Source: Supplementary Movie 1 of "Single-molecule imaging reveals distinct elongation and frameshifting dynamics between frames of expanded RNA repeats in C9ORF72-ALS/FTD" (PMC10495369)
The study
The authors use single-molecule imaging in living human cells to follow how the expanded GGGGCC repeat of C9ORF72 (linked to ALS/FTD) is translated without an AUG start codon (RAN translation) in its different reading frames (GA, GP, GR).

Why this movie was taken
It is the example for the GA-frame reporter with the normal upstream intron sequence. U-2 OS cells carry a reporter RNA with 70 GGGGCC repeats followed by SunTag in the GA frame, a degron that removes finished protein when auxin is added, and MS2 sites. Red: single RNAs, labelled by MS2 coat protein and tethered to the cell membrane so they can be tracked. Green (ST): SunTag peptide bound by scFv-sfGFP. A selected part of a cell is shown by TIRF; left merge, middle ST, right RNA. Green was taken every 5 s, red every 15 s; the clock (min:s) runs 00:00 to 30:00, although the supplement calls the movie a 5 min snapshot. No drug is mentioned besides auxin. Scale bar 5 µm.

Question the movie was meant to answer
Where is SunTag signal relative to single RNAs, and how does it behave over time on each RNA?

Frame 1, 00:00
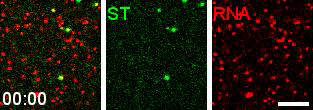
Each reporter RNA here carries 70 GGGGCC repeats, and ribosomes can start on it without an AUG. In the GA frame, the upstream intron sequence is known from other work to supply a near-cognate CUG start codon. A ribosome in that frame makes poly-GA and then SunTag epitopes, which scFv-sfGFP binds as they leave the exit tunnel. Nascent chains therefore concentrate the antibody on their RNA, while auxin-driven degradation removes finished protein that would otherwise hide them. MS2 coat protein marks each RNA and tethers it to the membrane, so the same molecule can be followed as ribosomes load, elongate and leave.

At the start, most RNAs are silent in this frame: dozens of RNA spots are scattered through this part of the cell, but only about half a dozen SunTag spots stand out. Most of these coincide with an RNA, as expected for active translation sites, and the brighter ones probably carry more nascent peptide, hence more ribosomes. One at the upper edge shows little RNA signal and could be released protein or an RNA that is poorly detected. A single frame cannot distinguish active elongation from stalled ribosomes, or permanently silent RNAs from those between bursts; following each RNA over time will test this.

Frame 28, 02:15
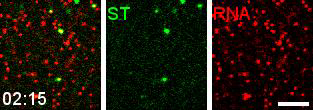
The same few RNAs keep their nascent GA-SunTag chains for more than two minutes, while most RNAs stay silent and none clearly switches on. The lower site and those near the upper edge persist, sharing only a slight common drift with their neighbours. Lasting association favours ribosome-bound peptide over chance overlap with freed protein, but it still fits either repeated initiation or slow or stalled ribosomes, since one ribosome may need minutes to cross the repeat and SunTag.

The clearest event is in the upper middle, where the brighter of two neighbouring SunTag spots closes a gap of about 1 µm. The two are still separate at 00:45, touch by 01:10 and remain a single spot at 02:15. Its greater brightness therefore probably includes the summed peptide of both, not just new initiation. Two RNAs may have become linked or merely lie closer than the microscope can resolve. Faint SunTag specks without clear RNA at 02:15 could be released protein passing through the TIRF layer.

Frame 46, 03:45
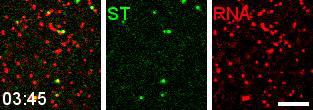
Two RNAs near the lower edge that were nearly silent in the GA frame now switch on. SunTag is barely detectable on them at 02:15, appears as weak specks by 02:45 and is distinct by 03:45. Both RNAs were already in view, so the gain probably reflects ribosomes that have crossed the repeat and are exposing successive epitopes, rather than RNAs entering the TIRF layer. The signal builds over about a minute, as slow elongation or the arrival of further ribosomes would predict. One site sits on an unusually large RNA spot that may hold several molecules. It was among the faint specks I suggested could be released protein at 02:15; its lasting growth on RNA now favours nascent chains.

The merged upper-middle spot resolves into two by 03:30, so its brightness was probably summed from neighbouring RNAs, and lasting fusion is unlikely. The other established sites persist, and most RNAs remain silent.

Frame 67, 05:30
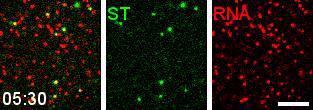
Another RNA, toward the lower right, probably begins to expose GA-SunTag chains. The SunTag signal on it emerges at about 04:30, is weak at 05:10 and still present on the RNA at 05:30. It could be an early ribosome emerging from the repeat, though so faint a signal needs to last longer to be convincing. The two RNAs that switched on earlier keep their signal without clearly brightening further. Their peptide load has probably levelled off, either because ribosome entry and exit balance or because a few ribosomes move very slowly.

A far-left site behaves differently. Nothing is there at 03:40, but SunTag is distinct beside a group of RNAs at 03:45 and bright by 04:00, then stays. Ribosomes could hardly expose so many epitopes in 15 s, so already made peptide, probably on a translating RNA, has entered the TIRF layer.

The upper-middle pair touches again around 04:00, then separates to about 1.5 µm, each partner retaining SunTag. The two therefore behave as independent translation sites that wander on their tethers. The bright upper-edge site still shows little RNA but moves with its neighbours, making freely diffusing released protein unlikely; a poorly detected RNA or immobile peptide remains possible. No established site clearly shuts off, and most RNAs stay silent.

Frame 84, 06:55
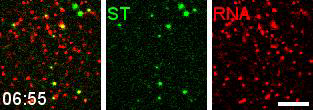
The RNAs now turn over in GA-frame activity: two gain nascent chains while one loses most of its own. The lower-right RNA was doubtful at 05:30, but its SunTag strengthens steadily to about 07:00, most clearly between 06:00 and 06:25, supporting ribosomes exposing successive epitopes. A weaker site appears on another RNA in the lower middle at about 05:45–06:00 and lasts to 06:55.

The large RNA spot near the lower edge shows the first clear decline. Its SunTag, present since about 02:15, falls between 06:10 and 06:30 to roughly a third and then holds at that weak level to 06:55, while the RNA remains. Most of its chains have probably been released, or its ribosomes dropped off early, without enough new initiation to replace them, but one or a few may remain. This argues against permanent stalling of all ribosomes on this RNA.

Beside the upper-edge site, a second bright SunTag spot appears at full strength within 5 s at 06:30 with little RNA. Elongation could hardly build it so quickly, so arrival in the TIRF layer, or separation from its neighbour, is likelier.

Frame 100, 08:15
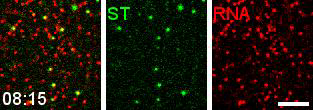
Several RNAs that were already active now carry more GA-SunTag peptide. SunTag strengthens gradually from 06:55 to 08:15 on the weak lower-middle site, confirming it as a translation site, and on the upper-left RNAs. The brighter member of the upper-middle pair dims slightly, so a focus change shared by all sites is unlikely. Ribosomes reading further into SunTag, with or without new arrivals, would explain the gains. These rises take a minute or more.

The large lower-edge RNA, which had kept about a third of its peptide, regains part of its load by 07:20–07:30, to roughly two thirds of its former level, and keeps most of it. This suggests that ribosomes can refill it after a partial run-down, although the spot may contain several RNAs taking turns.

The second upper-edge spot wanders about 1 µm in 10 s around 07:45, lies against the upper-right site at 08:00, nearly vanishes at 08:05 and is gone at 08:10–08:15. The original upper-edge site looks elongated at 08:10 and brighter at 08:15. Such movement with little RNA fits a mobile peptide cluster or a loosely tethered, poorly detected RNA. Overlap with a neighbour, or departure from the TIRF layer, explains the loss better than termination.

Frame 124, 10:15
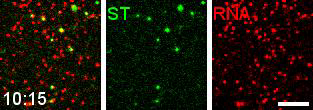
Three RNAs now lose their GA-frame signal while another gains it, so ribosome occupancy comes and goes on individual molecules. The lower-right RNA's SunTag drops by about a third at 08:35 and the rest goes within 5 s at 09:00. The lower-middle site loses all of its remaining signal within 5 s at 09:15. RNA remains at both places, so loss of peptide is likelier than loss of the RNA from the TIRF layer. Their signals lasted about four and a half and three and a half minutes: a rise over one to two minutes, a plateau, then a sudden end. In another SunTag study this shape marked a single ribosome decoding the epitopes and then releasing its finished chain (PMC4889334). One or a few ribosomes per spell would fit here too.

An RNA right of the upper-middle pair does the opposite: its SunTag is faint from about 08:20, distinct by 09:15 and sustained to 10:15. A weaker signal emerges on an upper-left RNA by 09:55.

The upper-middle site brightens after a second SunTag spot appears against it at 09:35, so overlap may contribute. The far-left site keeps almost full SunTag to 10:00 and loses it by 10:10 while RNAs remain there, too recently to call a lasting shutdown.

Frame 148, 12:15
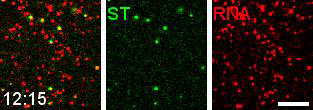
GA-frame activity keeps turning over, with one RNA shutting off and others gaining peptide. The RNA right of the upper-middle pair holds strong SunTag until 11:30, dims by about a quarter, keeps that level to 12:00 and is silent at 12:05, while its RNA spot and close RNA neighbour remain. Its active spell of nearly four minutes thus ends in two abrupt steps, as expected if very few ribosomes were present and the last released its whole chain at once; a long queue finishing in turn would fade more gradually.

The far-left site, dark since 10:10, stays silent with RNA still there, so it has probably shut off rather than flickered. The fainter member of the upper-middle pair dips briefly around 10:30 but otherwise keeps a steady load, as it has since the start. An RNA at the right edge, silent earlier, gains a weak signal from about 11:10, and the upper-left RNA strengthens. The brighter upper-middle site becomes elongated at 10:55 and weaker by 11:15, supporting overlap as part of its earlier brightness.

The upper-edge site fades, disappears at 11:55 and returns dimly at 12:15; so brief a loss fits movement through the TIRF layer better than termination.

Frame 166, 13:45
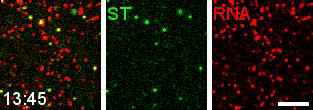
Ribosome load on the GA frame grows on some RNAs while others hold steady. The right-edge RNA, weak since about 11:10, fluctuates but carries strong SunTag by 12:55 and again at 13:45, so ribosomes have probably read further into SunTag or been joined by others. On the lower-right RNA that fell silent at 09:00, a faint SunTag signal emerges from about 12:10 and lasts. It lies within about 0.2 µm of the old site once the common drift is removed, so shutdown there was probably reversible, after a gap of about three minutes. The lowest active RNA in the upper central group, the fainter member of the old pair, keeps its load throughout.

A SunTag spot appears against the upper-left site at 12:40 and lies roughly 2 µm away by 13:15, while that site stays bright. This is too fast for new synthesis; a mobile translating RNA or a released peptide cluster entering view is likelier. The upper-edge SunTag recovers by 12:30 and persists, supporting brief movement through the TIRF layer rather than termination.

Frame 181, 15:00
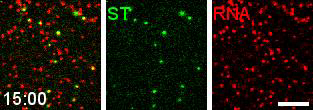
Two more RNAs enter GA-frame activity while one established site loses half its load. On an RNA already present in the centre, SunTag is marginal at 14:00–14:10, distinct by 14:35 and stronger at 15:00, as if the first ribosomes past the repeat were exposing successive epitopes. A second site appears at lower right within 10 s at 14:10, weakens, then is strongest at 15:00. So sudden an onset suggests that peptide already made came into the TIRF layer, while the later rise could be new epitopes. The faint site below it persists, supporting real translation there.

The left member of the two upper-left sites loses nearly half of its SunTag in one step at 14:45 and holds the rest, as if one finished chain left and another remained. The right-edge RNA fluctuates by about a third from 14:00 while its RNA remains; partial ribosome departure or a change in depth could explain this. At upper left, a large RNA spot resolves into several by 14:00, with SunTag staying on only one, so neighbouring RNAs can differ in activity.

The upper-edge SunTag falls sharply at 14:50 and is bright 10 s later, far too fast for synthesis, reinforcing movement through the TIRF layer.

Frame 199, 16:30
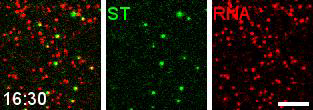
GA-frame translation keeps turning over, with peptide building on some RNAs as others lose it. The central RNA that became active by 15:00 brightens further, most clearly by 16:00, and then holds its signal. The two lower-right sites also strengthen, which supports continued reading into SunTag, possibly with new ribosomes joining. An RNA to the right of the centre gains a weak SunTag signal by about 16:00 that is still there at 16:30, probably an early ribosome past the repeat.

The left member of the two upper-left sites does the opposite: it keeps the level left after the step at 14:45 until 15:35 and loses all of it within 5 s at 15:40. RNA remains there and its neighbour stays bright, so a shared focus change is unlikely. Two similar abrupt steps about a minute apart suggest that two chains were released one after the other, the last ending this RNA's activity for now. The right-edge RNA drops to a weak signal at 15:45 while still in view, so partial ribosome departure now looks likelier. Most RNAs remain silent.

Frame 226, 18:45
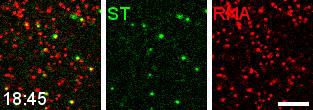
The GA frame completes another round of turnover: two RNAs lose their peptide while others gain it. The central site, active since about 14:00, holds strong SunTag through 18:00 and loses it within 5 s at 18:15. Its neighbours stay bright, so this looks like release of its last one or few nascent chains after roughly four minutes. RNAs remain nearby, but which one carried the peptide is unclear, so local loss from the TIRF layer is possible. The upper of the two lower-right sites drops by about a third at 17:10, holds to 17:50 and is gone 5 s later, again in steps, while the site below stays active. Its spell also lasted nearly four minutes.

The RNA right of the centre brightens steadily to about 17:20 and holds, confirming that its weak signal at 16:30 was early nascent peptide. The right-edge RNA also regains SunTag by 18:20, suggesting new or advancing ribosomes. A weak signal emerges from about 17:40 at an enlarged upper-left RNA spot, perhaps several molecules. Another rises lower in the centre from 18:10, within about 0.3 µm of the lower-middle site that went dark at 09:15, so it may be the same RNA reactivated. The upper-edge signal dims and broadens, consistent with loosely clustered peptide.

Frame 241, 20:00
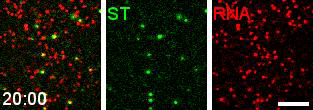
GA-frame output again falls on some RNAs while another gains it. The lower-central site, doubtful at 18:45, brightens steadily from 18:10 to about 19:50 and keeps its load on an RNA to 20:00. It now counts as a real translation site, and a rise over more than a minute and a half fits ribosomes exposing epitope after epitope. Its place matches the lower-middle RNA that went dark at 09:15, which suggests a second active spell after about nine minutes of silence.

The RNA right of the centre loses about half of its SunTag within 5 s at 19:15 and keeps the rest, as if one chain or one group of chains was released while at least one ribosome remained. The right-edge RNA dims over the same interval; a local depth change could contribute to both. The weak peptide on the enlarged upper-left RNA spot is lost within 5 s at 19:50, although the RNA persists.

Near the lower edge, one SunTag spot appears at 18:50 between two sites that were already active, reaches full strength within 15 s and then holds its position beside RNAs. Synthesis could hardly be so fast, so an already translating RNA or tethered peptide probably entered the TIRF layer. The lower of the two older sites is one of the RNAs that switched on by 03:45, so it has stayed occupied for more than 16 minutes.

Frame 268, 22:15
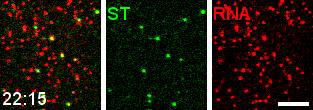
GA-frame activity passes between neighbouring RNAs: one long-active RNA falls silent as another nearby resumes. The RNA between the bright upper-middle and lower-central sites, the fainter member of the old upper-middle pair, keeps its usual SunTag through 20:40 and has none at 20:45, yet its RNA spot persists to 22:15. It had carried peptide since the start, for more than 20 minutes, so repeated initiation probably sustained it until the last chain or chains were released together.

To its right, two closely spaced RNAs, already in view, show faint SunTag from about 19:30 and a strong signal by 20:50. The site coincides with the RNA that fell silent at 12:05 once the common drift is removed. This fits reactivation of the same RNA after more than seven minutes, with ribosomes again exposing epitopes over about a minute. The site just right of it keeps a reduced load, as if one or a few ribosomes remain, and the right-edge RNA loses its residual peptide at 20:20.

The loose upper-edge signal fades through 21:10 and is almost gone from 21:30, longer than its earlier blinks. With little RNA there, departure or dispersal of the peptide cluster is as plausible as termination.

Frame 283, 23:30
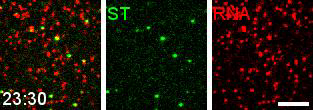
The lower-central RNA ends its GA-frame activity while the enlarged upper-left RNA spot resumes its own. SunTag on the lower-central RNA, rising since 18:10 and strong since 19:35, dims slightly from 22:30 and its remaining large signal is lost within 5 s at 22:50. RNA remains there and the other sites stay bright, so its last chain or chains were probably released together, after nearly five minutes, much like earlier sites.

The upper-left spot, quiet since 19:50, regains faint SunTag by about 22:20–22:50 and keeps it to 23:30. This suggests early ribosomes past the repeat, although several RNAs there may be taking turns. The site right of the centre also gains peptide from about 23:05, as if its remaining ribosomes advance or others join.

Near the lower edge, the lower of two paired spots loses its SunTag within 5 s at 23:20, about four and a half minutes after it appeared; RNA remains, so release is likely, though movement is possible. The whole field then shifts by about 1.2 µm in one step at 23:30, carrying the right-edge site near the top out of view and bringing a left-edge one in; neither reflects a change in translation.

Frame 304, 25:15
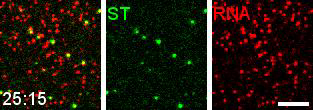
Ribosomes on the enlarged upper-left RNA spot keep adding to their GA-SunTag load. The signal is faint at 23:50, clear by 24:35 and bright at 25:15, so its weak return before 23:30 was genuine reactivation. This slow rise fits early ribosomes exposing successive epitopes, possibly with others following, although which RNA in the spot carries them is unresolved. The site right of the centre also gains peptide by 25:00, so its residual load was not permanently stalled.

The SunTag spot next to the upper-left site has held its place near the top since the movie began. At 24:45 it shifts about 1 µm within 5 s and lies beside different RNAs, while neighbouring sites barely move. A translating RNA that has slipped its tether, or peptide that has come away from its RNA as a cluster, is likelier than release at one place matched by synthesis at another.

The right-edge site near the top is back in view by 24:05 with its SunTag, confirming that its loss was not termination. The lower site near the bottom flickers and ends dimmer, too uncertain to call ribosome departure. Two new faint central specks need to persist; the lower one lies where the lower-central RNA went dark at 22:50. Most RNAs stay silent.

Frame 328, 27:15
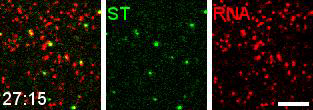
One RNA loses half of its GA-frame peptide while another builds nascent chains. The site to the right of the bright upper-middle one, active again since about 19:30, keeps strong SunTag to 25:50, drops to less than half by 26:20 and then holds near half to 27:15. Its RNA persists and the upper-middle site stays bright, so some chains have probably been released without replacement while others remain. Its lower-right neighbour dips by 26:20 and recovers by 27:00, too ambiguous to assign to initiation.

Of the two faint central specks, the lower persists and strengthens through 27:15; the upper vanishes by 25:40. The slow rise and RNA overlap favour early ribosomes exposing more epitopes. Its place matches the lower-central RNA that went dark at 22:50 and, before that, at 09:15, so one RNA has probably now entered a third active spell. At the enlarged upper-left RNA spot, SunTag resolves into two lobes by 25:35, suggesting peptide on two RNAs, then dims somewhat from 26:35.

The mobile SunTag spot beside it moves again by 25:55 and is gone by 26:15. A bright spot appears beside the strengthening central site at 26:05 with little RNA and is gone by 26:20; this fits mobile peptide, not synthesis.

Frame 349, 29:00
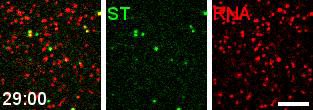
Ribosomes leave two RNAs while the enlarged upper-left RNA spot regains GA-frame peptide. SunTag to the right of the centre holds until 28:00, falls to about half by 28:20 and is faint thereafter. This probably reflects chains released without enough replacement, with one or a few ribosomes left. The lower-central site, rising since about 24:50, keeps its load to 28:50 and loses it within 5 s. This third spell on what is probably the same RNA lasted about four minutes, like the first two, and ended just as abruptly. RNA is still detected there at first but grows faint, so loss from the TIRF layer remains possible.

At upper left, two distinct lobes brighten from 27:30 to 27:50 and persist on RNA. They support two neighbouring translating RNAs, and the earlier dimming was not shutdown. A third spot beside them, about 0.5 µm from where the near-top site sat until 24:40, strengthens over about a minute from 27:25 and shifts toward them with little RNA. Renewed translation on a poorly detected RNA and mobile peptide are both plausible.

The upper-right site elongates by 28:05 and resolves into two by 28:25, both overlapping RNA. Two already translating RNAs separating explains this better than rapid new synthesis.

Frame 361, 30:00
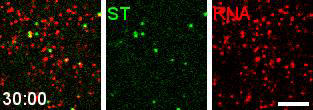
Little GA-frame turnover is certain in the last minute: the established sites keep nascent peptide and most RNAs stay silent. The RNA to the right of the bright upper-middle site keeps about half of its earlier load, probably one or a few remaining ribosomes. Weak SunTag on the RNA right of the centre drops out and returns by 30:00, too close to the detection limit to call reinitiation. The lower-right RNA, reactivated at about 12:10, still carries one of the strongest loads.

The upper-right pair shows one spot from 29:50, brighter at 30:00. Re-approach of two translating RNAs is likely, although one may have left. The upper-left lobes also draw together while keeping SunTag, as tethered neighbours would.

Above them, SunTag is faint at 29:20 and distinct from 29:40, but little RNA underlies it, so mobile peptide is as plausible as new translation. A spot below them at 29:40 nearly vanishes within 10 s, too fast for a translation cycle.

Across the movie, GA-frame activity was confined to few RNAs at once. Some RNAs were active in spells of minutes that could return at the same place. Others, including the bright upper-middle, lower and upper-right sites, kept SunTag for the whole half hour.

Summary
Each reporter RNA is tethered to the membrane, and ribosomes that start in the GA frame without an AUG, near its repeat, make poly-GA and then SunTag epitopes. The antibody gathers on nascent chains and leaves with them, so SunTag on an RNA probably reports ribosomes that have passed the repeat.

At 00:00 about seven SunTag spots stood out among roughly 70 RNAs. Later frames showed about ten to fifteen, and most RNAs stayed silent in this frame throughout. Two kinds of active RNA appeared. Some worked in spells of about three and a half to five minutes: SunTag rose over one to two minutes, held, and then vanished, the last step taking 5 s or less (lower right at 09:00, right of the upper-middle pair at 12:05, centre at 18:15, lower centre at 22:50). Spells returned at the same place, probably on the same RNA: three times at the lower centre (from 05:45, 18:10 and 24:50) and twice right of the upper-middle site (from 08:20 and 19:30). Others stayed occupied far longer. The upper-middle, lower and upper-right sites kept SunTag for all 30 minutes, and the fainter partner of the upper-middle site for over 20. The lower-right RNA resumed at about 12:10 and never stopped. Meanwhile, RNAs wandered, sometimes overlapping neighbours.

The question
Largely answered. About two thirds of SunTag spots lie within 0.4 µm of an RNA, several times more than chance placement would give (about 15%), but only about one RNA in ten carries one (00:00, 08:15, 15:00, 23:30, 30:00). On individual RNAs the signal rises, persists for minutes to the whole movie, and disappears while RNA remains, and it can return. This fits GA-frame translation that is intermittent on some RNAs and sustained on others.

The movie does not prove that every spot is nascent peptide, because no translation inhibitor is used. It gives no initiation or elongation rates either. Crowding, movement in depth and slower RNA sampling leave some identities uncertain, and no other frame or intron-lacking reporter is shown for comparison.

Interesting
1. RNAs of the same design differ: many stay silent, some show short spells, and a few are active for 20–30 minutes. In the same study's run-off movie, on a different GA reporter, nearly all GA sites lost SunTag within about 7 minutes of imaging once initiation was blocked. The long-lived sites here therefore probably keep initiating, although stalled ribosomes are not excluded. Reversible switching and differences between identical RNAs were also seen with other SunTag reporters (PMC4889334). Moderately sure. Test: harringtonine during imaging, asking whether long-lived sites run off; compare spell and gap lengths with random-initiation models.

2. Many spells rise slowly and end in one or two abrupt steps (08:35 and 09:00, 14:45 and 15:40, 17:10 and 17:55). In other work a rise, plateau and sudden loss was best explained by a single ribosome releasing its finished chain (PMC4889334), so RAN initiation here may be rare enough that one or a few ribosomes make each spell. Moderate confidence; joint release of queued ribosomes or drop-off could look similar. Test: compare step sizes with single released SunTag proteins, and add a second peptide tag downstream.

3. Some bright, mobile SunTag has little RNA (06:30, 26:05), and one site that had kept its place for over 24 minutes moved off at 24:45. Some sites also appeared at full strength within about 15 s (03:45, 18:50), too fast for synthesis. These could be peptide clusters escaping degradation or translating RNAs entering the TIRF layer. Low confidence; RNA may be poorly detected or lag behind in the slower channel. Test: simultaneous imaging with puromycin, varied auxin, and a SunTag control without poly-GA.

